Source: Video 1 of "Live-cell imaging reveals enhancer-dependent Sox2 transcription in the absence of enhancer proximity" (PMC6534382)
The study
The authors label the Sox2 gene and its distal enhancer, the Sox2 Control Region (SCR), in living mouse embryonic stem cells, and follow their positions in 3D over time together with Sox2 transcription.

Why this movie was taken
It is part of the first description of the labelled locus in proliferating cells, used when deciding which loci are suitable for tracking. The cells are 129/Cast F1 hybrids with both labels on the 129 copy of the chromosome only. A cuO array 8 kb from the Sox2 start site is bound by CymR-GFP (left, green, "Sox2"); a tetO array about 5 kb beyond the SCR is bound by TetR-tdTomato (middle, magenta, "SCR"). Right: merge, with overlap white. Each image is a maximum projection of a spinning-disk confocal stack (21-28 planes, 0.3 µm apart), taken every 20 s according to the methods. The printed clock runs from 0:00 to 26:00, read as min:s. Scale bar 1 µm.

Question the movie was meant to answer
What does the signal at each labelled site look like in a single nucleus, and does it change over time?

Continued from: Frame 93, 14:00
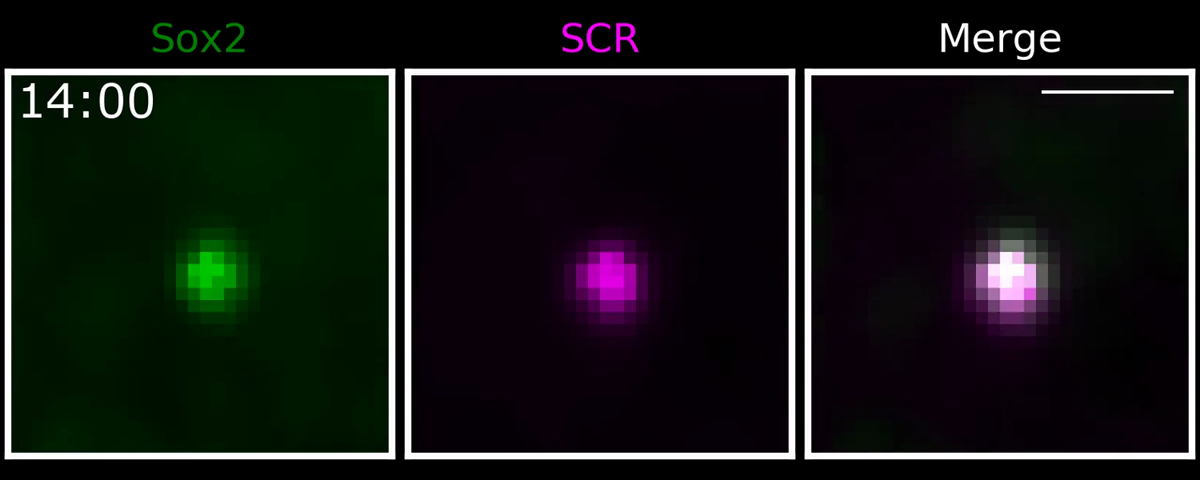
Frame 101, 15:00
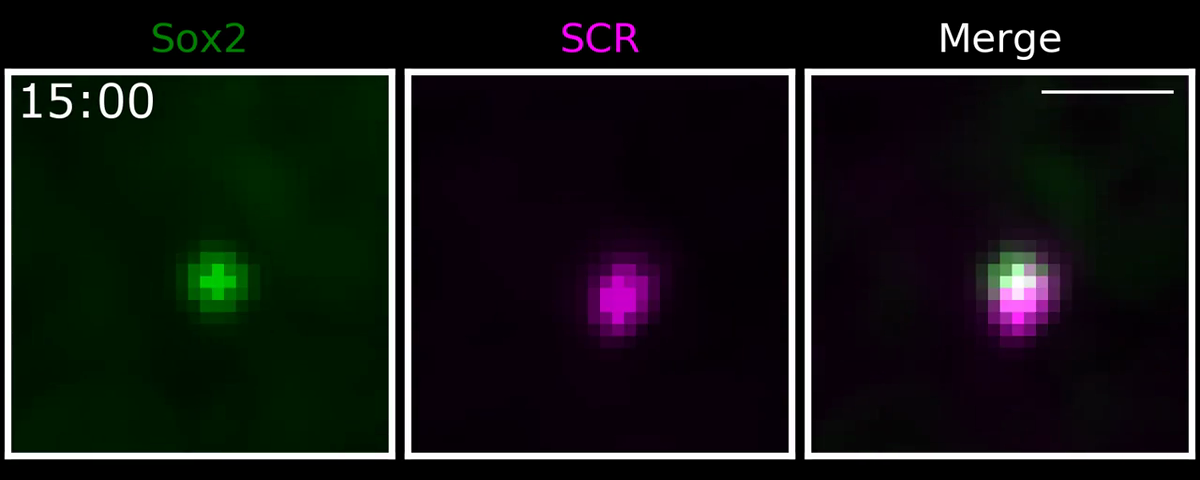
The enhancer end of the locus stays mostly compact but moves around the gene, so its position can vary without the rod-like stretching seen earlier. From near-coincidence, the SCR focus shifts to one flank of Sox2, then to another, then toward the opposite side, with projected centres less than about 0.1 µm apart. In the last step it moves nearly 0.1 µm relative to Sox2, opening the spacing to about 0.12 µm. This fits constrained jostling of the tether, or rotation of the pair.

TetR-tdTomato alternates between a round, bright focus and a slightly dimmer, short oval, never separating into two. Sister SCR copies moving slightly out of register would do this, as would one flexing array. Sox2 remains one compact focus. The close spacing at 14:00 therefore did not last, which again argues against a rigidly locked pair, although the opening is within the earlier range.

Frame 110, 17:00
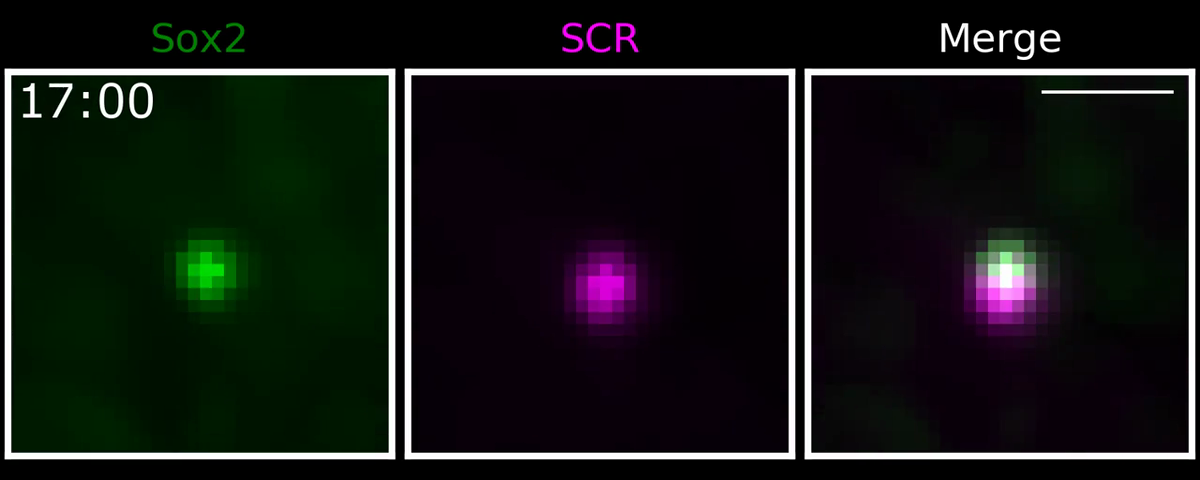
The gene and its enhancer now hold nearly the same arrangement, so the tethered fibre can linger in one conformation as well as jostle through several. Unlike the shifts between flanks just before 15:00, the SCR stays on one flank of Sox2 in every image, with projected centres about 0.12 to 0.16 µm apart. It does not return to the side it kept to through most of 2:00 to 11:00, but lies roughly at right angles to it, so the locus can hold more than one orientation for minutes. A slowly relaxing polymer, crowding by neighbouring chromatin, slow nuclear rotation or chance could explain the pause. A fixed offset between channels could contribute, but the direction varied earlier, so it cannot explain everything. The pause shows neither a stable loop nor contact.

TetR-tdTomato is first a dimmer, short oval, then becomes round and finally recovers brightness, without stretching or splitting. Sister SCR copies lying close together or a single tetO array both remain possible, while CymR-GFP stays one compact focus.

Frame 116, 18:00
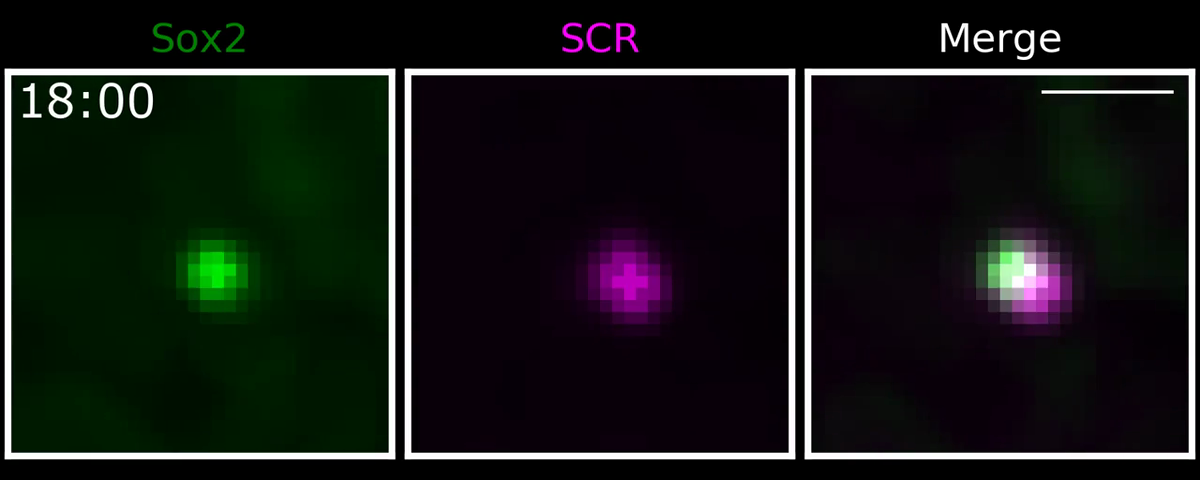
The gene and its enhancer break out of the arrangement they held around 17:00, so that pause was a temporary conformation of the fibre and not a fixed one. The SCR first moves about 0.1 µm onto Sox2, and their projected centres nearly coincide; a change in their relative position cannot come from drift of the whole nucleus. They remain close in the next image. The SCR then slips out by about 0.1 µm on an adjacent flank, restoring a spacing of about 0.12 µm along an axis turned by roughly 70°. Constrained jostling of the tether, or tumbling of the pair through the viewing axis, would both do this; the brief overlap does not show contact.

As the elements converge, TetR-tdTomato dims and becomes an oval about 0.6 µm long, then rounds up and partly recovers brightness. Sister SCR copies slipping out of register or one flexing array remain possible, and CymR-GFP stays a single round focus.

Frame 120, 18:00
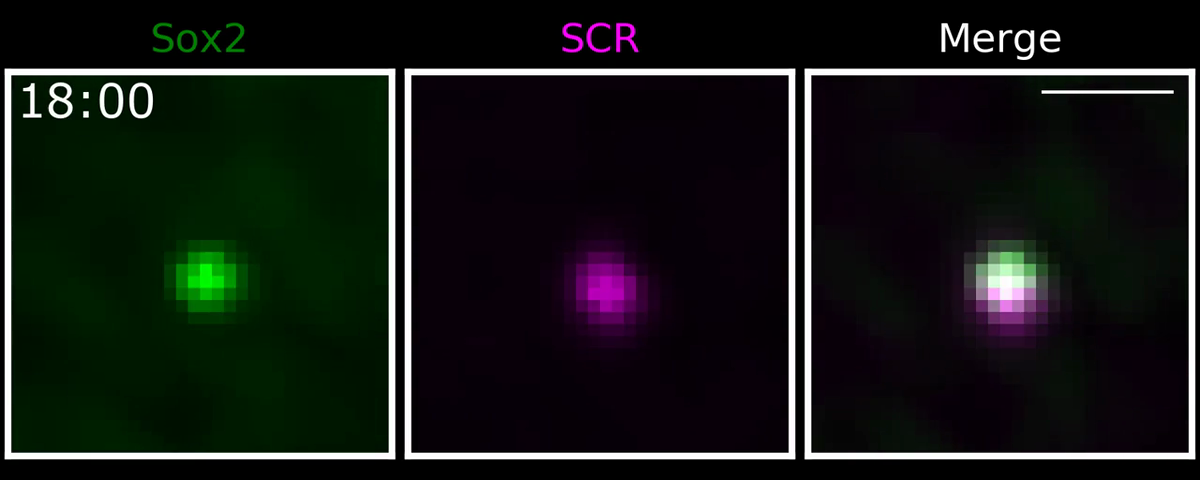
The enhancer end of the locus crosses onto the gene and emerges on a neighbouring flank within two time steps, continuing the loose, tethered wandering that followed the pause around 17:00. The SCR focus first moves about 0.1 µm onto Sox2, and their projected centres nearly coincide. In the next step the spacing reopens to just under 0.1 µm along an axis turned by some 60° from the start, which brings the SCR back to the side it held around 17:00.

During the near-coincidence, TetR-tdTomato forms an oval about 0.5 µm long that extends past Sox2 at both ends, then becomes round again. As at 12:00, the coinciding centres partly reflect an elongated signal straddling the gene, so they do not show enhancer–promoter contact. Sister SCR copies slipping briefly out of register or one flexing array would both fit; no gap appears, and CymR-GFP stays a single compact focus.

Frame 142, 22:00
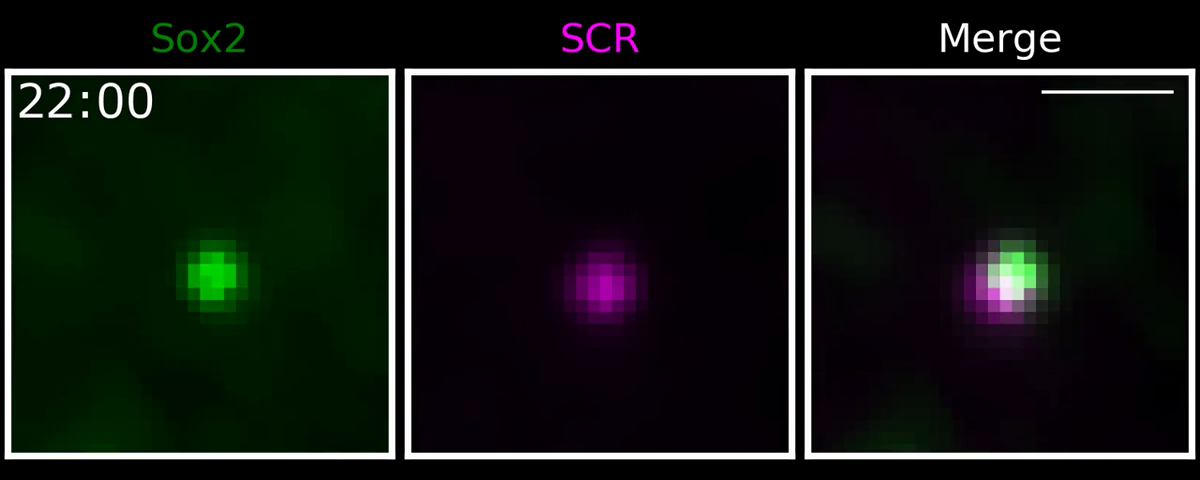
The gene and its enhancer stay tethered side by side, drawing together and then apart without the enhancer crossing to the far side of the gene, so the locus again favours one broad orientation, as around 17:00. After 18:00 the projected centres stay about 0.06 to 0.1 µm apart. They open to nearly 0.2 µm in a single image after 21:00, close to about 0.08 µm in the next, and are about 0.12 µm apart by 22:00, with the axis turned by some 45°. TetR-tdTomato is compact at the widest point, so this spacing is less ambiguous than during the rod-like episodes. So brief an opening fits constrained jostling, not lasting release of the enhancer.

TetR-tdTomato forms one dim, tilted oval around 19:00, then rounds up and brightens, as in earlier reversible episodes, but stays dimmer than in the first minutes, so slow bleaching may now contribute. At the widest spacing, CymR-GFP dims and lengthens slightly, then recovers. Sister Sox2 copies slipping out of register could do this, but so could motion during the stack, which would also affect that spacing, and no second focus appears.

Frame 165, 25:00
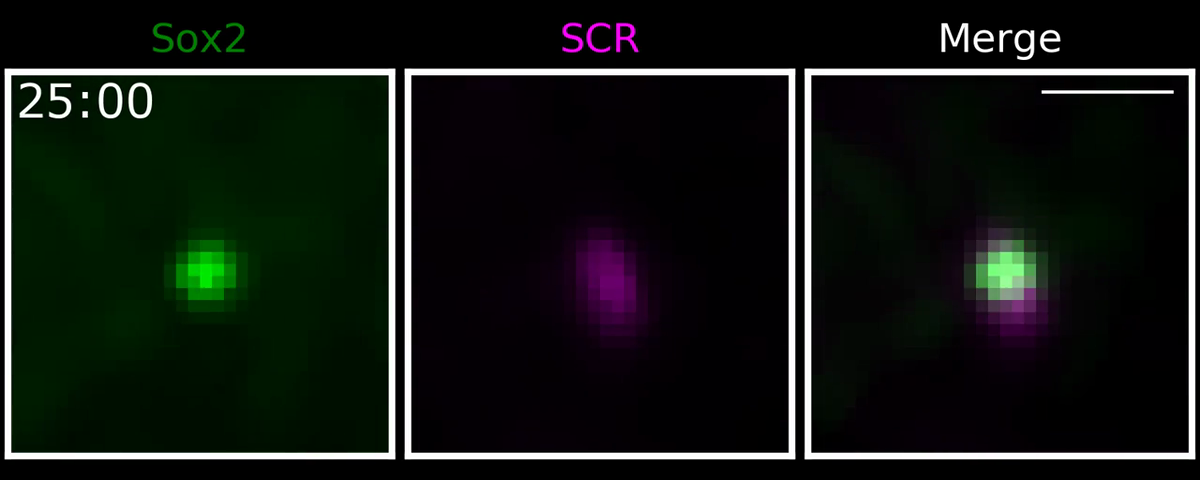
The enhancer end of the locus opens out again and reorients repeatedly while the gene end stays compact, so the SCR side has marked local freedom. TetR-tdTomato goes from compact and bright at 22:00 to dim, then to a rod about 0.8 µm long by 23:00. It shortens, then extends along an axis turned by roughly 50° around 24:00, rounds up partly near 25:00, and draws out again close to the 23:00 axis. CymR-GFP remains one round focus throughout, so the lengthening is not smearing of the whole locus; turning of the nucleus could still swing the rod without moving Sox2 in this view, which follows it.

Two loosely paired sister SCR copies changing their relative positions could behave this way, as could one flexible tetO array; no gap appears, and movement during the stack could distort individual images.

The projected centres vary between about 0.07 and 0.17 µm without lasting separation. Although the rod turns, the SCR centre stays on the same broad side of Sox2 as around 17:00 and 20:00, so the orientation has mostly held for nearly ten minutes. The rod makes these centres averages, not measures of contact.

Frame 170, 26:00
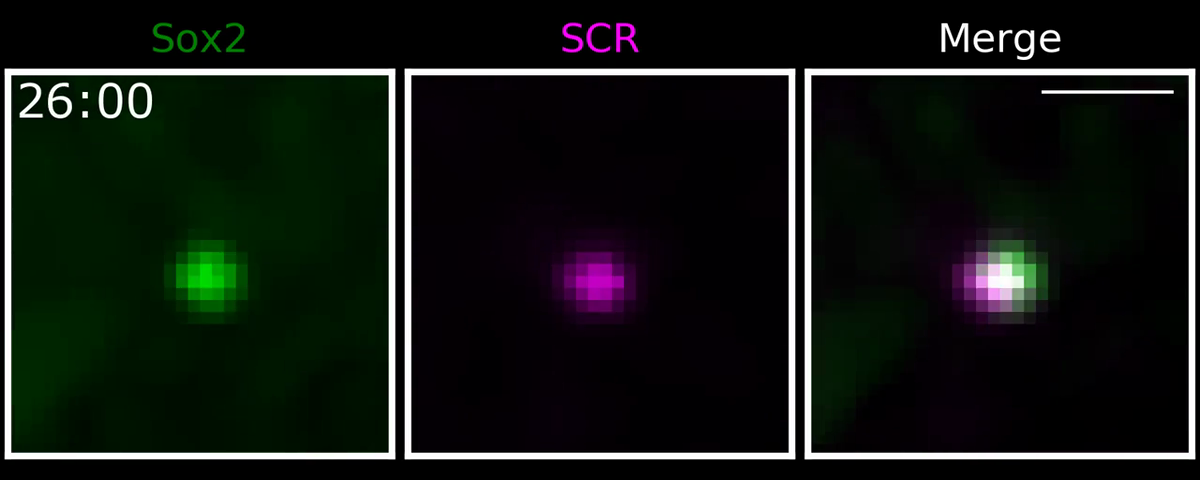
The enhancer end of the locus folds up again and swings around the gene, so the movie ends with another reversible extension and no lasting separation. TetR-tdTomato goes from a dim rod to a brighter oval and then, by 26:00, to a compact, nearly round focus. This fits sister SCR copies coming back into register, perhaps along the viewing axis, or one tetO array contracting.

The SCR centre moves about 0.1 µm relative to Sox2, to another flank. The axis between them turns by roughly 80° while the projected spacing stays near 0.1 µm, as expected for a short, flexible tether, although the early rod makes part of that turn uncertain.

Across the 26 minutes, gene and enhancer remain neighbours without a lasting trend in spacing, although the SCR keeps mostly to one side of Sox2 from about 2:00 to 11:00 and to another from about 16:00 until this last turn. CymR-GFP never clearly splits, whereas the SCR signal repeatedly stretches and once resolves into two, so replication remains possible but unproven. Duplicated copies would blur the meaning of any measured distance, and neither label shows contact or transcription.

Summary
In this mouse embryonic stem cell, the chromatin fibre keeps Sox2 and its distal enhancer, the SCR, in one small nuclear neighbourhood while letting their arrangement fluctuate. The labels report DNA position, not transcription. The view follows Sox2, so only relative motion can be read. From 0:00 to 26:00 the projected centres stay within about 0.2 µm (median 0.11 µm), with no lasting trend. Small steps are superimposed on slower persistence: the SCR keeps mostly to one side of Sox2 from about 2:00 to 11:00 and to another from about 16:00 to 25:00. This fits constrained, flexible chromatin better than a rigid pair, although rotation, hidden depth and localisation error contribute.

The SCR end also changes form reversibly. Its TetR-tdTomato signal is repeatedly stretched between about 3:00 and 7:00, splits briefly into two soon after 7:00, then folds up by 9:00. It extends again between 11:00 and 13:00 and around 23:00–25:00, and is compact at 26:00. CymR-GFP remains essentially one round focus. Two cohesin-held sister SCR copies are the likeliest explanation, but one flexing tetO array remains possible. In a human cell line, tetO-marked sister chromatids switch between unresolved and partly resolved states every few minutes in late G2 (PMC6504890), so reversibility does not argue against sisters.

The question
The movie answers this partly. In this nucleus Sox2 gives one compact focus throughout, dimming and lengthening only slightly, in one image after 21:00. The SCR signal does change: it is a single focus at 0:00, 17:00 and 26:00, a rod at 7:00 and 12:00, and two dim foci about 0.4–0.5 µm apart in two successive images soon after 7:00. TetR-tdTomato is also dimmer late in the movie, probably partly from bleaching, but it partly recovers at 26:00. A locus that looks single in one image may therefore hold replicated copies, so judging suitability for tracking needs the whole time series. Replication itself is unproven, because the split was brief, only one label showed it and no cell-cycle marker is present. One nucleus cannot show how common this is, although SCR foci in three other cells of the study (Video 2) mostly stay rounder.

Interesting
First, the SCR stretches while Sox2 stays round. Any sister Sox2 copies must almost always lie within about 0.2 µm in projection. Sister cohesion may be looser at the SCR, or the SCR alone may have replicated, though array size and label could also differ. The asymmetry is clear; its cause is uncertain. Swapping the arrays and adding a replication marker such as PCNA would test this.

Second, SCR extension reverses within minutes and the rods at 7:00 and 12:00 lie along similar axes. At the split the two foci are of similar brightness, each about half as bright as the compact focus or a little more, as two equal copies should be. I am moderately confident that the extension is real rather than blur, less so about sisters. Faster 3D imaging, and cohesin depletion after replication, would help.

Third, the enhancer keeps to one side of the gene for about nine minutes, moves over it, then keeps to another side for about ten. That persistence is longer than shuffling the images would give, so a fixed channel offset or independent jostling cannot explain it all. Slow polymer relaxation, temporary anchoring or slow nuclear rotation could, and my confidence in choosing between them is low. Orientation persistence could be measured in 3D across many cells, with nuclear landmarks to remove rotation.

